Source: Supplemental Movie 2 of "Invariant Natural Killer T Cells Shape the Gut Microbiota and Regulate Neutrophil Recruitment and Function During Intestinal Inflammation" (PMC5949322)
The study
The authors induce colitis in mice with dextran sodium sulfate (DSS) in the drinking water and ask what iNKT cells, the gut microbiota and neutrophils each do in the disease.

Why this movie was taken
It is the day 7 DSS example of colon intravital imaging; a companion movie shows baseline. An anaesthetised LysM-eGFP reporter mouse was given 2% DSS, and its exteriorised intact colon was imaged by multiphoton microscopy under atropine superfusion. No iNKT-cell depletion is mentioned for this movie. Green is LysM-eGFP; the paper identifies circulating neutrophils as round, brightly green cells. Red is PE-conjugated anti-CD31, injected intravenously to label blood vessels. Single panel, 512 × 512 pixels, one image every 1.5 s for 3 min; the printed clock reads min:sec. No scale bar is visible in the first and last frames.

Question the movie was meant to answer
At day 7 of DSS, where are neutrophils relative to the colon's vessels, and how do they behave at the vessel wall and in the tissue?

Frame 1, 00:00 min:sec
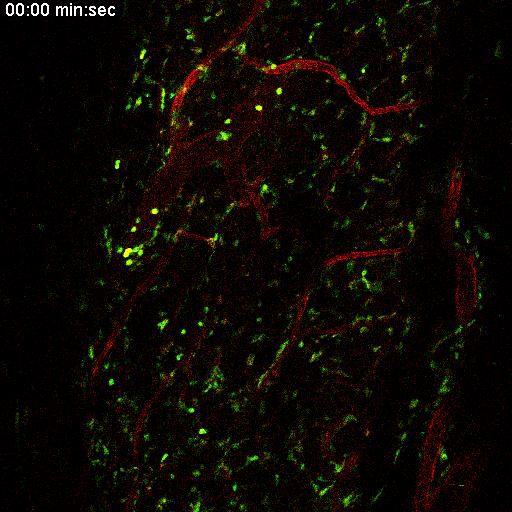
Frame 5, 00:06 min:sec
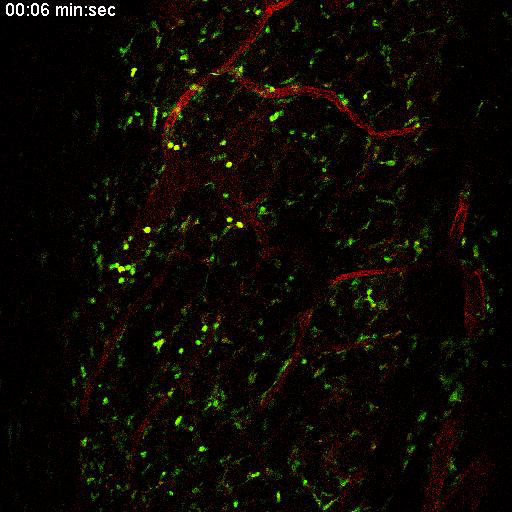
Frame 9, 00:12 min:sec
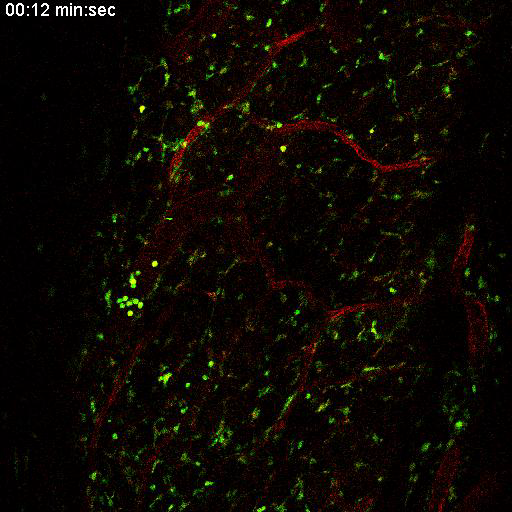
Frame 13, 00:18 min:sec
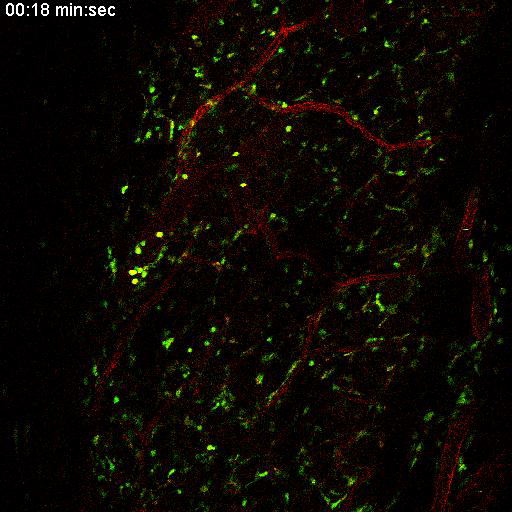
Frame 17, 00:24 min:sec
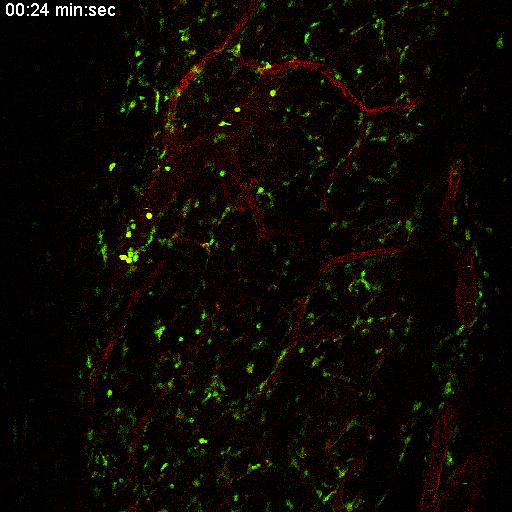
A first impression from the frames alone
Two-channel signal may separate blood-exposed neutrophils from tissue myeloid cells. Seen: many round cells over the venule carry signal in both the LysM-eGFP and the PE channel, while most irregular tissue cells, and several compact bright ones, carry mainly eGFP. When depth shifts (frames 4, 90, 103, 107), the lower cluster reads mostly eGFP-only; at other times (frames 93, 110, 121) double-signal round cells dominate there. Established: mouse neutrophils express CD31, and antibody injected into blood labels cells exposed to plasma. Inference: the movie may contain an unused inside/outside label, and the cluster could be luminal neutrophils beside an antibody-negative perivascular myeloid cuff. Bleed-through of very bright eGFP into the PE channel is a serious alternative, since the eGFP-only views are also the dim ones.

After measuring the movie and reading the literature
Yellow neutrophils are mostly the brightest green cells
In one movie of an inflamed mouse colon, cells look yellow mainly because they are very bright green, and equally bright cells in the tissue turn yellow too, so the colour does not reliably tell which cells are inside the blood.

During colitis neutrophils gather in colon venules, and a vessel antibody that also marked blood-exposed cells would show which are still inside. The first reader saw yellow cells, with both LysM-eGFP and CD31-PE signal, over a broad venule and in a cluster, and mainly green cells elsewhere.

The decisive tests, raw channels and a mouse without antibody, are not available. What follows comes from one compressed movie and its baseline companion.

The pattern is there. Strong red occurs in 350/1537 venule and 332/890 cluster detections but in 77/2589 mid-bottom tissue detections, and the cluster turns green in the frames named.

Most of this is brightness. Over 6,698 detections, green features alone predict 82% of the variation in red, region alone 15%, and adding region to green about 1% more. Red rises gently with green until green saturates and then appears to climb steeply, in all five regions tested, as expected when the display stops counting green while a proportional red signal goes on rising. A simulation without any label on cells reproduces this, with parameters chosen by hand. Of the brightest detections, 54/54 in tissue are strongly red, beside 85/87 in the venule; six fixed tissue sites turn yellow. The cluster, offered as luminal, is no redder than tissue over most of its range, and its redness follows its greenness from frame to frame (r = 0.90).

Some results go against a pure brightness account. At green 170-200, very strong red appears in 107/199 venule but only 19/135 tissue detections; in the brightest class red separates venule from tissue with AUC 0.76. Venule cells exceed a tissue-trained prediction by 4-20 units, and their red/green ratio is slightly higher even without saturated pixels (0.40 against 0.35). Hidden green, haze over the vessel, or a weak true label could each explain this. In the baseline movie unsaturated luminal detections are less red than tissue, which speaks against the label, but saturated ones are redder, and streaks and contrast settings limit the comparison.

The paper uses CD31 only for vessels; Figure 5 shows yellow cells inside and outside hand-drawn walls. Sorting leukocytes by intravenous antibody is established with CD45, and bleed-through giving false double signal is well known.

Conclusion: seen, yellow follows brightness. Inferred, the shared red is eGFP leakage. Untested, a weak real label in venule cells and a separate perivascular cuff. Hue should not be used here to place cells inside or outside vessels.

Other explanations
1. True PE-anti-CD31 on luminal cells dominates the colour: about 5%. For: the venule excess. Against: region alone explains 15% of red variance (7% above green 140) and bright tissue detections are yellow in 54/54; the cluster, the proposed luminal example, is at or below tissue prediction for green 60-200.

2. A weak true label on venule cells over a dominant brightness effect: about 15%. For: red >120 in 107/199 venule against 19/135 tissue detections at green 170-200; AUC 0.76 in the brightest class; red/green 0.40 against 0.35 in round unsaturated cells (265 against 956). Against: clipping hides the true green of compact in-focus cells, vessel haze adds red, and in baseline unsaturated luminal detections are less red than tissue. Not settled.

3. A separate dim, antibody-negative perivascular cuff enters focus when the cluster looks green: untested. Elongated dim cells flank the cluster and the drawn wall in Figure 5E, but dim cells look green whether labelled or not, so hue is no evidence.

4. Leaked antibody on tissue cells as well: not excluded; it would also remove the inside/outside meaning.

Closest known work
Nearest opened: PMC10759158 (passages): intravenous CD45 antibody separates blood-exposed from tissue leukocytes, including neutrophils, by flow cytometry in mouse lung. Same principle as the proposed label; different antibody, organ and readout. PMC6886781 (passages): overlapping emission causes bleed-through and false positives, worse under multiphoton; same artefact, other fluorophores. PMC11367956 (passages): LysM-eGFP mice with intravenous anti-CD31 in a far-red dye, in heart; no CD31 sorting of neutrophils in the passages read. PMC5949322 (source, passages): same cells and dye, hue unused. PMC7683517 (opened; searched words not found). PMC11478878: abstract opening only. Left as new: nothing established; only the unresolved small venule excess. CD31 on mouse neutrophils is general knowledge, not tested here.

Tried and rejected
Fixed-threshold segmentation held mean green artificially narrow; replaced by fixed apertures. Gaussian amplitude fits were unreliable in crowded cells; they gave higher red/green in the venule (0.49-0.70) than in the static group (0.40-0.57), which goes against my reading. Rim ratios did not decide. One script failed on an array shape. The rigid registration improved main-movie alignment from 0.40 to 0.64 correlation only, and did not help the already stable baseline movie. Seven searches gave no direct match on CD31-labelled circulating neutrophils in vivo or eGFP leaking into PE.

